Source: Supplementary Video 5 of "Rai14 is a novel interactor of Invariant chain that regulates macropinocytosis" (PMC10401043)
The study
The authors study Rai14, a poorly characterised membrane- and actin-associated protein, in antigen-presenting cells. They deplete it with siRNA and examine MHC II uptake, macropinocytosis and cell migration.

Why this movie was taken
It is the Rai14-depleted (siRai14) condition, to be compared with a control-siRNA movie. The cells are MelJuSo, a human melanoma line used as a model of antigen-presenting cells. They express PH-PLCδ-GFP, a biosensor that binds the lipid PtdIns(4,5)P2, which is present at the plasma membrane. MHC II is labelled by an Alexa 647-conjugated antibody against HLA-DR (L243), added to the medium immediately before imaging according to the caption. Left panel: merge (MHC II red, PtdIns(4,5)P2 green); middle: MHC II alone in grey; right: PtdIns(4,5)P2 alone in grey. Live spinning-disk confocal imaging, one frame every 30 s, 53 frames; the printed clock (min:s) runs from 00:00 to 26:00. No scale bar is visible in the frames supplied.

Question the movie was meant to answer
In a cell depleted of Rai14, how do the PtdIns(4,5)P2 and MHC II signals behave over time at membrane ruffles and any macropinocytic structures?

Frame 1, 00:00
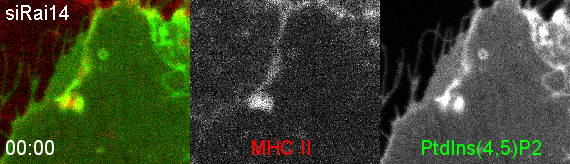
The broad, thin margin of a Rai14-depleted MelJuSo cell is folding its plasma membrane into ruffles, the structures that can curl over and close into macropinosomes. PtdIns(4,5)P2 helps recruit and regulate the actin machinery that raises these folds. In other cells its level in the membrane falls as a macropinosome closes, through hydrolysis by phospholipase C or conversion by PI3-kinase (PMC4179697), and PH-PLCδ-GFP then falls back into the cytosol. L243 binds surface HLA-DR and should stay with it if the membrane is internalised, so the two probes together can follow a fold from ruffle to vesicle. The experiment asks how that sequence runs without Rai14.

At this moment a ruffle-like ridge carries both markers inward from the cell edge to a compact cluster rich in MHC II and PtdIns(4,5)P2; stacked membrane probably adds to both signals. A second, convoluted ruffling zone on the opposite flank is rich in PtdIns(4,5)P2, with a larger ring at its inner border. A small PtdIns(4,5)P2 ring sits alone in the lamella with a faint MHC II signal, so antibody has probably already reached its membrane. The rings could be open cups, recently sealed macropinosomes or folds cut in cross-section; one frame cannot tell. Thin filopodia or retraction fibres project beyond the edge, and the diffuse GFP inside reports unbound sensor.

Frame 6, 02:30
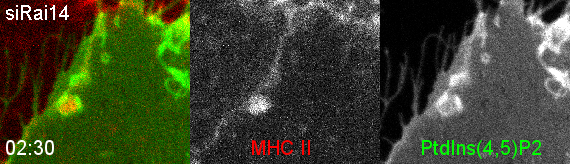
The cell is reshaping its ruffles into rounded, cup-like or vesicular compartments, and their membranes keep PtdIns(4,5)P2. By about 01:00 the compact cluster at the ruffle base has opened into a PtdIns(4,5)P2 ring around an MHC II-rich core, and both persist to 02:30. The core is much brighter than the antibody-containing medium, so trapped fluid alone is unlikely to explain it; folded or densely packed HLA-DR-bearing membrane probably contributes.

On the opposite flank, the ruffling membrane rearranges within 30 s steps, condensing into a PtdIns(4,5)P2-rich knot and then a curved wall around a new pocket. The neighbouring larger ring shrinks gradually while staying attached to this wall, through constriction, fluid loss or a shift in focal plane. The small lamellar ring barely changes. Retained PtdIns(4,5)P2 fits cups still open to the surface, or sealed vesicles slow to lose the lipid; these frames cannot separate the two or assign either to Rai14 loss.

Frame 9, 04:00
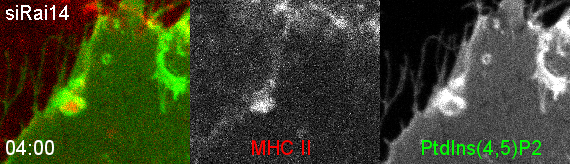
The ruffling flank is folding its membrane into a thicker, PtdIns(4,5)P2-rich wall around a widening pocket. The neighbouring ring's slow shrinkage turns abrupt: its lumen largely collapses by 03:00, and by 03:30 no separate ring remains beside the thickened wall. Its outline stays PtdIns(4,5)P2-positive while the lumen closes, which favours an open cup or fold flattening back into the ruffle over a sealed macropinosome losing its lipid, although movement out of focus remains possible. Thin processes, probably membrane tubules or narrow surface folds, extend inward from the wall, peak at 03:30 and have partly withdrawn by 04:00.

MHC II is barely detectable along this wall, so strong PtdIns(4,5)P2 does not simply predict strong L243 signal. HLA-DR may be sparse there, or the antibody may reach it poorly. The compartment on the opposite flank still holds its MHC II-rich core, while PtdIns(4,5)P2 membrane thickens on its edge-facing side, probably an adjoining fold. The small lamellar ring keeps its form, but a thin PtdIns(4,5)P2-positive strand reaches from the margin toward it at 03:00 to 03:30 and is gone by 04:00, perhaps a fold or tubule that could link the ring to the surface.

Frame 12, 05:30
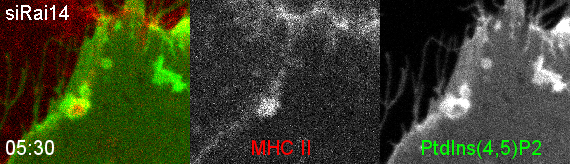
The cell is dismantling the pocket on its ruffling flank: the curved wall straightens by 04:30, its inward processes are essentially gone by 05:00, and a compact PtdIns(4,5)P2-rich bar remains at 05:30, separate in this plane from the ruffles nearer the edge. The pocket leaves no resolved vesicle, so collapse or unfolding is likelier than macropinosome closure, though the bar could still join surface folds above or below the focal plane. It remains poor in MHC II.

On the opposite flank, thin lamella widens outward beside the ridge, and the MHC II-rich compartment shifts slightly inward. Its PtdIns(4,5)P2 rim stays uneven but does not fade, while the adjoining fold changes shape every 30 s. This membrane is active, yet there is no lipid loss to mark sealing.

The small lamellar ring, stable until now, becomes a blurred disc from 04:30. It has probably contracted or shifted out of focus, with PtdIns(4,5)P2 still present.

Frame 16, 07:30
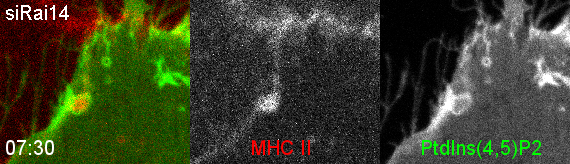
The cell raises a second cup against the MHC II-rich compartment and then loses it. By 06:00 the adjoining fold has swept into a PtdIns(4,5)P2-rich arc around a pocket. The arc fades from 06:30 and is nearly gone by 07:00, leaving no distinct MHC II-filled vesicle, only a faint patch with weak PtdIns(4,5)P2 and MHC II signal. Flattening back into the lamella is the simpler reading, though closure into a small, dim vesicle is not excluded.

As it goes, the compartment's own rim becomes thinner and dimmer, while PtdIns(4,5)P2-rich membrane spreads along the adjacent cell margin. This may be early lipid loss, or simply less fold membrane overlying the rim. The rim remains above cytosolic signal and in contact with the margin, and the MHC II core persists, so sealing is still unproven.

The small lamellar ring regains an open centre by 07:30, so a focal shift now explains its earlier blur better than lasting contraction. A thin PtdIns(4,5)P2-positive strand again runs between it and the edge, suggesting a surface connection. On the opposite flank, the MHC II-poor bar sprouts branching processes again, and a small PtdIns(4,5)P2 spot without clear MHC II appears deeper in the cell than the bar by 07:30.

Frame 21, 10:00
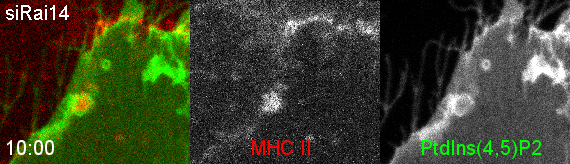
The cell is building its largest PtdIns(4,5)P2-rich fold so far. The branched bar on the ruffling flank shortens its processes and compacts by 08:30, then swells from 09:00 into a broad, scalloped mass. By 09:30 to 10:00 strands link it to the ruffled edge, supporting the idea that it is surface membrane folding over the lamella, probably pushed by actin assembly. Stacked membrane could account for the strong signal without new lipid synthesis. It still lacks matching MHC II signal. The small PtdIns(4,5)P2 spot that appeared deeper in the cell at 07:30 holds its place beneath the fold, with almost no MHC II; it was never seen budding from the fold, so it could be a vesicle or a membrane pit entering the focal plane.

Around the MHC II-rich compartment, the adjacent marginal fold loses PtdIns(4,5)P2 signal while the rim stays a distinct ring. The dimming suspected at 07:30 as early lipid loss therefore looks more like changing fold overlap. The MHC II core persists, and the faint patch left by the 06:00 cup fades toward the signal of the surrounding lamella by 10:00.

The small lamellar ring's strand recedes toward the edge by about 09:00, yet the ring remains PtdIns(4,5)P2-positive. Either its surface connection lies out of plane, or it is a sealed vesicle retaining the lipid.

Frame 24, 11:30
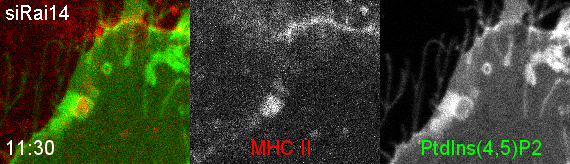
The cell is redistributing its large PtdIns(4,5)P2-rich fold rather than sealing it into a vesicle. On the ruffling flank the scalloped mass thins and shifts toward the edge by 11:00, then becomes a hooked wall around an inward-facing bay by 11:30. No closed ring separates, and the wall still lacks matching MHC II signal.

Thin PtdIns(4,5)P2-positive processes now run deeper into the lamella: one lengthens from the wall's tip by 11:00, and another appears obliquely nearby. A third extends inward from the margin at the base of the broad protrusion, gaining a swollen tip by 11:30. They are probably narrow surface folds or membrane tubules; the swelling could be a small cup or a curled end, but it has no lumen here.

Beside the MHC II-rich compartment, the marginal fold contracts into a thick wedge against the rim, so its earlier dimming was reversible remodelling. The rim, its MHC II core and the small lamellar ring persist, still without the lipid loss expected around sealing.

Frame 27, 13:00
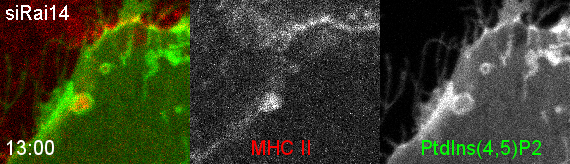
The cell turns the wedge beside the MHC II-rich compartment into an advancing lamella. The wedge spreads along the margin by 12:00, then narrows into a PtdIns(4,5)P2-rich ridge with thinner membrane extending beyond it, probably driven by actin. Weak MHC II signal follows the ridge. As this overlying membrane thins, more of the compartment's rim is exposed, still PtdIns(4,5)P2-positive, touching the ridge and enclosing MHC II, so it shows no lipid sign of sealing.

On the ruffling flank, the hooked wall collapses into a thinner, stepped fold by 13:00 without leaving a resolved vesicle. The oblique process loses its outer part by 12:30, and a short segment remains deeper in the cell, probably a tubule that broke or a fold leaving the focal plane. The small MHC II-poor spot nearby keeps its PtdIns(4,5)P2. The swollen tip noted at 11:30 is lost by 12:00, arguing against a stable cup.

At the broad protrusion's base, a GFP-poor gap appears by 12:00 and partly fills by 13:00, perhaps an indentation that displaces cytoplasm. The small lamellar ring persists with the same faint MHC II signal it has carried from the start.

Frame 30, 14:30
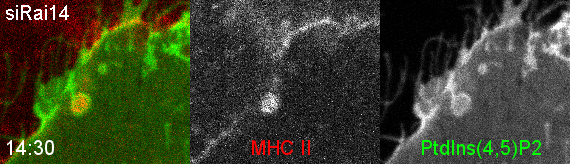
The cell is drawing the MHC II-rich compartment away from its marginal ridge, leaving a narrow PtdIns(4,5)P2-positive neck between them. Their broad contact at 13:00 becomes a short stalk by 14:00 and a thin strand by 14:30, while the compartment rounds up and L243 fills a more regular disc. This fits a cup narrowing toward closure, but the strand could also be a tubule or adjoining fold, so scission is not shown. The rim dims modestly as overlying membrane clears, yet remains about twice the cytosolic signal; decisive lipid loss is still absent.

Beyond the ridge, the lamella spreads outward and encloses a GFP-poor gap at 14:00 that fills by 14:30, as the ridge breaks into a branched fold. Membrane probably spread across the gap, although a focal shift could contribute.

On the ruffling flank, the small MHC II-poor spot dims sharply between 13:30 and 14:00. Lipid loss, flattening or movement out of focus all fit, and without cargo its fate cannot be followed. The detached process segment slides deeper into the cell.

The small lamellar ring becomes an irregular, elongated structure at 13:30, then a compact body without a clear lumen by 14:30. Contraction, a fold joining it or defocus could explain this; PtdIns(4,5)P2 persists.

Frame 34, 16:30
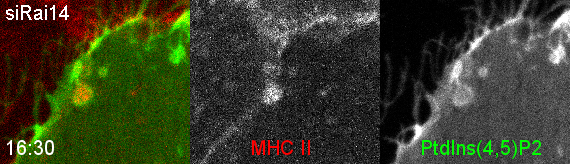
The cell reverses the apparent neck narrowing beside the MHC II-rich compartment. Its marginal ridge condenses by 15:00 into a PtdIns(4,5)P2-rich knot that meets the compartment broadly at 15:30, then lengthens and tapers by 16:30. This weakens my 14:30 reading of progressive closure; the strand was probably part of a mobile fold. The compartment's rim gradually becomes fainter and less distinct, while L243 persists inside and a weaker MHC II patch appears beneath the knot. Lipid loss is possible, but so is a focal shift, and contact at the knot leaves sealing unproven.

The lamella beyond it withdraws, opening a GFP-poor gap from 15:30 behind a thin process that probably remains attached to the substrate.

A faint MHC II punctum deeper in the cell, clearest from 15:30, lacks matching PtdIns(4,5)P2 and may be an endosome carrying internalised antibody. The GFP-poor gap at the base of the former broad protrusion, open since 12:00, has rounded into a pocket just inside the margin. Its L243 signal exceeds that of the medium, so HLA-DR-bearing membrane probably lines or overlies it, as in a persistent indentation or open cup, although blur from the bright margin may contribute.

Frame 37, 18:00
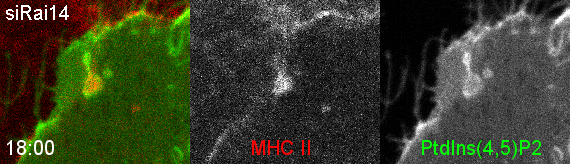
The cell pushes thin lamella outward past the old marginal ridge, leaving that ridge as an internal PtdIns(4,5)P2-rich stalk on the MHC II-rich compartment. A cytoplasm-free gap between new and old edges at 17:00 is filled by 17:30, probably by actin-driven spreading. By 18:00 the stalk is slender, and its outer end no longer visibly meets the new margin. L243 signal tapers into it, suggesting a continuous fold or tubule that may still open onto the surface out of plane. The compartment's rim becomes clearer again at its inner base, so the fading at 16:30 was not sustained lipid loss. Apparent detachment from the edge therefore still does not show sealing. As it changes shape the compartment moves toward the small lamellar ring, closing over a third of the distance between them since 16:30 while the ring hardly moves.

On the ruffling flank, the dense fold opens into an elongated, MHC II-poor loop, probably a cup or a fold cut in section. The rounded pocket near the margin, open for about five minutes, is lost by 17:00 without a resolved vesicle, favouring an open indentation. Deeper MHC II puncta are still seen, but their positions jump too far between frames to follow one, so more than one endosome may be passing through the plane.

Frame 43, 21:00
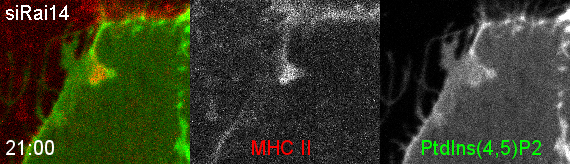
The cell is drawing its margin in along the stalk, which now looks like a continuous surface fold leading to the MHC II-rich compartment. The outer lamella narrows to a remnant while the PtdIns(4,5)P2-rich edge extends down the stalk. L243 marks a line from margin to compartment at 20:30, and a GFP-poor cleft opens beside the stalk by 21:00. The apparent detachment at 18:00 was therefore probably not separation, although a tubule reaching a sealed vesicle could look similar.

The compartment continues its shift until it abuts the long-lived small PtdIns(4,5)P2 ring at about 19:00, and by 19:30 no gap is resolved between them. MHC II then tapers toward the ring, yet the ring stays recognisable, so docking or a shared tubule is likelier than complete fusion. The compartment's own rim dims from 20:30 until it barely stands out from its interior, while MHC II persists; lipid loss, thinning folds or focus could explain this.

On the ruffling flank, the loop is lost without yielding a resolved vesicle, and a patchy PtdIns(4,5)P2-rich margin takes its place. The deeper MHC II puncta are no longer clear after 18:30.

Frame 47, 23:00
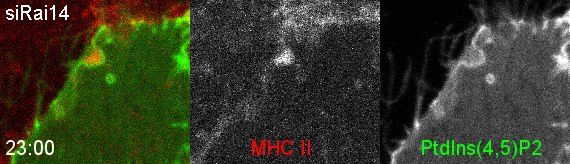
The cell parts the small PtdIns(4,5)P2 ring from the MHC II-rich compartment, weakening the case for their fusion. They still touch at 21:30, are resolved by 22:00 and are clearly apart by 23:00. The compartment does most of the moving, shifting toward the cell's corner as the ring drifts only slightly inward. The ring keeps its PtdIns(4,5)P2, and its faint MHC II signal is no stronger after the contact than before it, so no transfer from the compartment is detected. It could be a sealed vesicle slow to lose the lipid or a tubule open out of plane.

The outer lamella is gone by 22:00, leaving probable retraction fibres and placing the compartment almost at the margin. Its rim becomes distinct again, so the 20:30 dimming was not lasting lipid loss. The MHC II line to the corner shortens and becomes less distinct as the core persists, consistent with a surface-linked fold being drawn outward rather than a macropinosome moving inward.

On the ruffling flank, patchy membrane condenses into a PtdIns(4,5)P2-rich knot by 23:00, without obvious MHC II enrichment.

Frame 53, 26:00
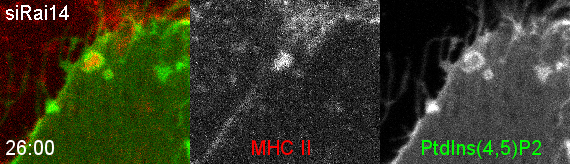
The cell rounds up the MHC II-rich compartment into its most vesicle-like form yet. It is a wedge joined to the margin until 24:30, with a second small PtdIns(4,5)P2 loop between it and the cell's corner that closes up by 25:00. It then gains an edge-facing wall, and by 26:00 a complete PtdIns(4,5)P2 ring encloses the L243 signal, set slightly inside the edge. This may be late closure, but earlier separations reversed, a link could lie out of plane, and the rim keeps its lipid. The small ring comes to lie against it again, still distinct, so contact without fusion recurs.

The nearby margin retracts into a concave edge between probable retraction fibres. A PtdIns(4,5)P2-rich knot forms at a fibre base by 23:30 and persists, probably gathered membrane, without matching MHC II; surface L243 narrows to a line along the smoother edge. On the ruffling flank, a long inward process peaks at 24:00 and is gone by 26:00.

Across 26 minutes, ruffling is vigorous and most pockets collapse. Neither structure that can be followed throughout, the MHC II-rich compartment or the small ring, shows sustained PtdIns(4,5)P2 loss. One depleted cell alone cannot attribute that to Rai14.

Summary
A Rai14-depleted MelJuSo cell folds its margin into ruffles, where PtdIns(4,5)P2 probably supports the actin assembly that raises the folds. A fold may curl into a cup and seal as a macropinosome, or flatten back. Here most appear to flatten. On the ruffling flank, a ring collapses by 03:30 and a pocket is dismantled by 05:30. A large fold builds by 10:00 and collapses by 13:00, and a later loop (18:00) is also lost, none leaving a resolved vesicle. Many ruffles recede in other cells too (PMC4179697), so collapse alone is not a depletion effect. A small MHC II-poor PtdIns(4,5)P2 spot appears on this flank at 07:30 and dims at 14:00, its nature unresolved.

On the other flank, an MHC II-rich cluster present at 00:00 opens by about 01:00 into a compartment with a PtdIns(4,5)P2 rim, which persists to 26:00. It narrows to a neck at 14:30, rejoins the marginal ridge by 15:30, and tapers into a stalk at 18:00. It then lies near the margin and rounds into a complete ring by 26:00. A small ring that can be tracked throughout is touched by it repeatedly without visible fusion.

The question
This movie answers partly. PtdIns(4,5)P2 is dynamic at ruffles, concentrating in folds and redistributing within 30 s to a few minutes. On the MHC II-rich compartment it persists for about 25 minutes at roughly two to three times cytosolic signal (05:30, 13:00, 18:00, 26:00); dimming at 16:30 and 20:30 reversed, while that at 07:00 reflected fold overlap. MHC II stays in that compartment, faintly in the small ring and along some margins, but is weak over the PtdIns(4,5)P2-rich ruffles (05:30, 13:00).

The control-siRNA movie runs differently. A ruffle carrying both markers curls into a ring by 02:30. Its PtdIns(4,5)P2 signal falls to cytosolic level between 03:30 and 05:00, while an MHC II spot remains until about 08:00. The contrast with 25 minutes of retention fits delayed lipid loss without Rai14. However, sealing is unproven here, so a cup that never closes would look the same, and this is one cell per condition in one plane.

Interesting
1. PtdIns(4,5)P2-rich ruffles carry only weak L243 signal, about 1.5 times that over cytoplasm, against more than five times in the compartment. HLA-DR may be sorted unevenly, or antibody access may differ. In the control, ruffle MHC II and PtdIns(4,5)P2 overlap more closely, although its images are less noisy. Test with a general membrane dye, tagged HLA-DR and pre-labelling with L243 Fab.

2. L243 fills the compartment's interior, more than four times brighter than the medium, and PH-PLCδ-GFP there stays near twice cytosolic level. A clear fluid lumen should exclude GFP, so folded membrane inside, or membrane just above or below the plane, is probable. Test with fluid dextran, an isotype control, washout with surface quenching, and correlative electron microscopy.

3. The small ring keeps PtdIns(4,5)P2, is touched by the compartment from about 19:00, separates by 23:00 and touches again by 26:00. Its faint MHC II signal is present from 00:00 and does not rise after contact, which argues against fusion. Tethering, a shared tubule or chance proximity remain. Test with fast volumetric imaging, Rab5 and PtdIns3P sensors, and photoactivated membrane cargo.

